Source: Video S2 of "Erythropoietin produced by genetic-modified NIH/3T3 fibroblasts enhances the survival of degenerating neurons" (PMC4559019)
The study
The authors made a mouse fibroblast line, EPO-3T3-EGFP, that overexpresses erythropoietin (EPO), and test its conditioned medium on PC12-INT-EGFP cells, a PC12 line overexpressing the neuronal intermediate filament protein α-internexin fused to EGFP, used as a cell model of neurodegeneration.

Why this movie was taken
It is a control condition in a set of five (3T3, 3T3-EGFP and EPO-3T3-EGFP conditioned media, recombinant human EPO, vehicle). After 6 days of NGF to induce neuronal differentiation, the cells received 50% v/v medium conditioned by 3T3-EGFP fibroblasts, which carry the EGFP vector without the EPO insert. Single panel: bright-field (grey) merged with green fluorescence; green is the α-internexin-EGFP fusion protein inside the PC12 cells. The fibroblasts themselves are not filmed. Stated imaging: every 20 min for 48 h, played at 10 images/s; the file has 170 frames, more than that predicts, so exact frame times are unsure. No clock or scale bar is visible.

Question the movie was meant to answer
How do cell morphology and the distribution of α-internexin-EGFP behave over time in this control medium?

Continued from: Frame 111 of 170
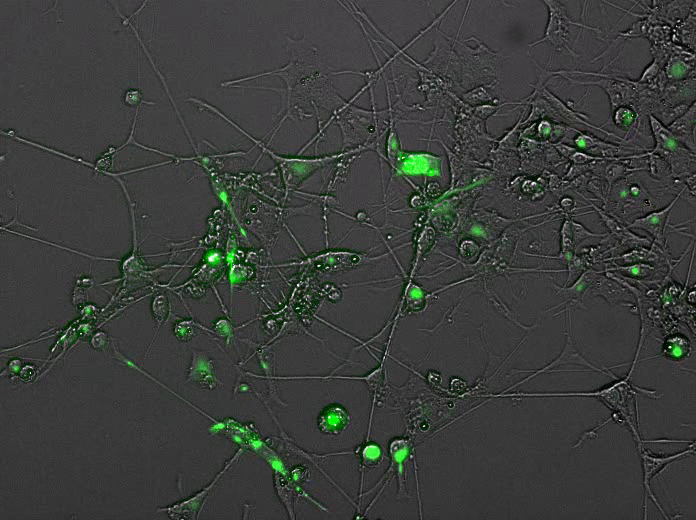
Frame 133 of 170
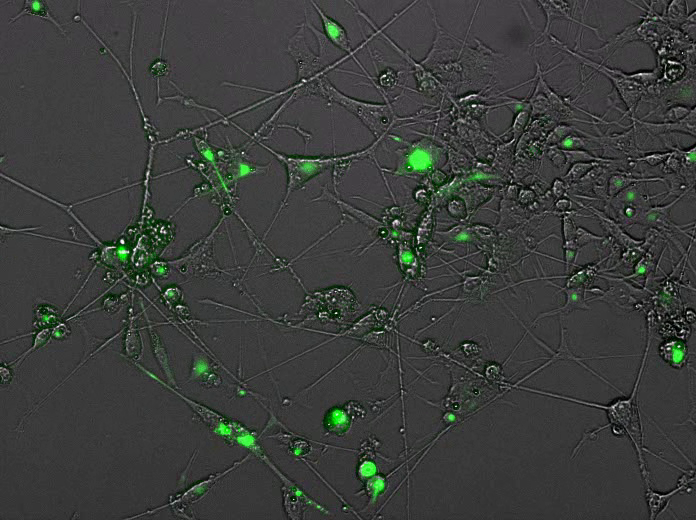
The network is consolidating around anchored points. Left of centre, the loaded cluster comes apart: two α-internexin-bearing cells stay behind and re-spread, while the other somata gather, mainly by frame 122, into a compact, blebbed clump against the multipolar cell to its left. Neurite tension stronger than the somata's adhesion would explain this.

The lower-left spindle profile slides toward its long process, withdrawing from its lower end. Its patches merge into two compact masses while the process regains signal, so the earlier dimming was not lasting loss; remobilised protein or process thickening could explain it.

Of the three rounded cells, the blebbed one sheds or uncovers granular material but keeps its dense mass. The teardrop cell folds against the sphere, and a small α-internexin bead separates by frame 118 and moves steadily outward along a thin neurite. A shed fragment, a travelling swelling or a small cell are all possible.

The broad loaded cell near the centre gathers its signal into a round core with a dim skirt by frame 129, suggesting central accumulation as its edge thins.

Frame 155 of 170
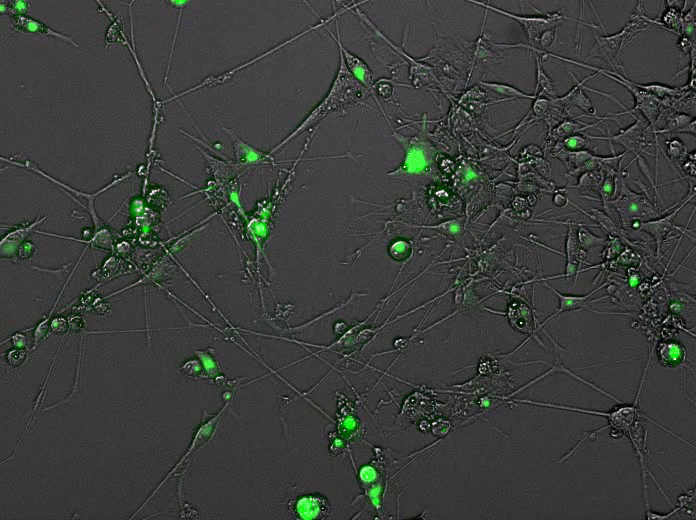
Loss of adhesion now overtakes even the steadiest loaded cells, while others still re-spread. The lower-left spindle profile, the presumed daughters, holds its long process through frame 139, then loses it within one interval and is contracted at 140. It stays held by the opposite, signal-bearing process for a frame, is pulled down that process at 142 and ends as a rounded, bright profile, so its two α-internexin masses have merged or overlap. Recoil toward the remaining anchor is likely; rounding also concentrates the signal.

An elongated loaded cell in the central cluster rounds up, separates and is a smooth sphere by frame 146, its dense mass still off-centre, another deposit surviving contraction intact.

The broad loaded cell instead grows pointed processes around its bright core, so the edge thinning I inferred was not lasting withdrawal. Left of it, α-internexin extends down a slender cell's process by frames 148-151. A rounded labelled cell and a triangular neighbour slide in along collapsing, beaded neurites at 152-154. By 155 both are gone from that spot and a blebbed, bright body overlies the slender cell's process, with the slender cell still distinct. The body is therefore a neighbour, probably one or both of these arriving by recoil.

Below, a granular, weakly labelled cell crawls past its neighbour, rounds up at frame 151 and flattens again, so rounding there remains reversible.

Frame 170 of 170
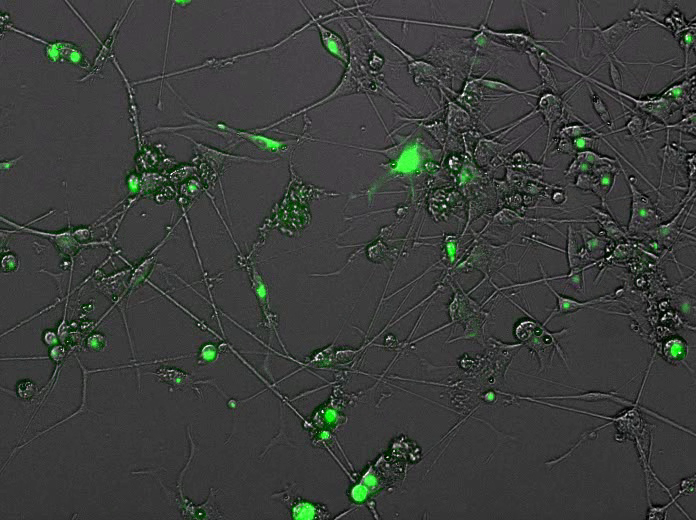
Membrane failure now probably kills a heavily loaded cell, the clearest death in the movie. The blebbed, bright body left of the broad loaded cell keeps dense α-internexin through frame 165. At 166 its signal-bearing area doubles into a larger, dimmer sphere as the dense mass disperses; between 168 and 169 half of the remaining signal goes, leaving a granular remnant by 170. Swelling followed by rupture and protein leakage fits necrosis, possibly secondary to apoptosis, and repeats the sequence seen at 33-36. The smooth sphere released from the central cluster holds a steady signal through frame 158 and has lost it by 159, leaving a shrunken, granular body, so its deposit did not last.

The slender cell slides past the dying one by frame 160 with its mass compact, confirming that they are separate cells. The broad loaded cell sends α-internexin into a lengthening process, so heavy load alone does not dictate failure. The left clump lets go below and recoils up its neurite at 168-170, yet much of the network persists. Whether EPO changes this balance requires the companion movies.

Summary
After six days of NGF, PC12 cells form a network of somata and tensioned neurites, and each cell's shape probably reflects a balance between adhesion and actomyosin pull. α-Internexin load varies widely, often as one compact mass per soma. Frame numbers are safest; at the stated 20-min interval, 170 frames would be about 56 h, not 48.

Through frame 26, bridges break, the most overloaded cell rounds, and a spindle cell pulls its soma into its process. One rounded cell appears to divide at frames 29-31, a second probably at 33-36. The overloaded cell deforms into lobes at 41, recovers, and leaves view by 65, its fate unknown. Loaded cells then translocate and round near frame 89, while somata regroup into clumps by 122. Four loaded cells lose their signal abruptly and leave granular remnants (27-28, 33-36, 158-159, 165-170), probably through membrane failure, so death is scattered and not only late. Yet the spindle cell, heavily loaded throughout, re-spreads at 60-63 and is still extending processes at 170, with much of the network around it.

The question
The movie partly answers it. In this control medium the cells do not follow one course: they repeatedly round, bleb, withdraw neurites and often re-spread (frames 18-24, 32-37, 60-67, 90-96). α-Internexin-EGFP mostly stays concentrated in somata and travels with them (26, 89), but it also enters processes (60, 148-170), merges or shifts between patches (90-133), and disappears from failing cells. In earlier work, α-internexin excess in PC12 cells first enhanced neurite outgrowth and later brought massive filament accumulation and degenerating neurites, while EGFP alone did not aggregate (PMC3428284); the mixture here is compatible with that. One companion vehicle field also shows rounding, clumping, compact masses and a bright branched cell replaced by a granular body between frames 120 and 140, so these behaviours need not come from the fibroblast medium. Cells overlap, leave view and are unevenly loaded, and fluorescence cannot distinguish filaments from aggregates. Single fields cannot show whether the medium protects or harms, or what EPO adds.

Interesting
First, NGF-treated cells apparently divide (29-31 and 33-36), with α-internexin turning diffuse beforehand and, in the first case, compact in both daughters. Some cells may escape cell-cycle arrest and disassemble deposits in mitosis. I am fairly confident of the first division, less so of the second and of the disassembly, since focus and crowding could contribute. Confocal imaging with a DNA dye, EdU and phospho-histone H3 would test this.

Second, compact masses survive rounding and travel intact, yet one deforms (100-111), others seem to merge (by 133), and in at least two dying cells the mass disperses as the cell swells (32-33, 165-166). They may be dynamic assemblies and not rigid aggregates, or proteases may release the EGFP as cells fail; calpain activity rises in the related peripherin model (PMC3282651). Confidence is moderate for deformation and dispersal and low for merging; FRAP, calpain inhibition and correlative electron microscopy would test this.

Third, load does not simply predict fate: the broad loaded cell keeps extending processes while more compact, rounded loaded cells lose their signal, often after swelling. Adhesion or protein state may matter more than amount. This rests on few cells, so confidence is low. Tracking many cells with a membrane-permeability dye and a caspase reporter, with adhesion or myosin activity altered, would test it.

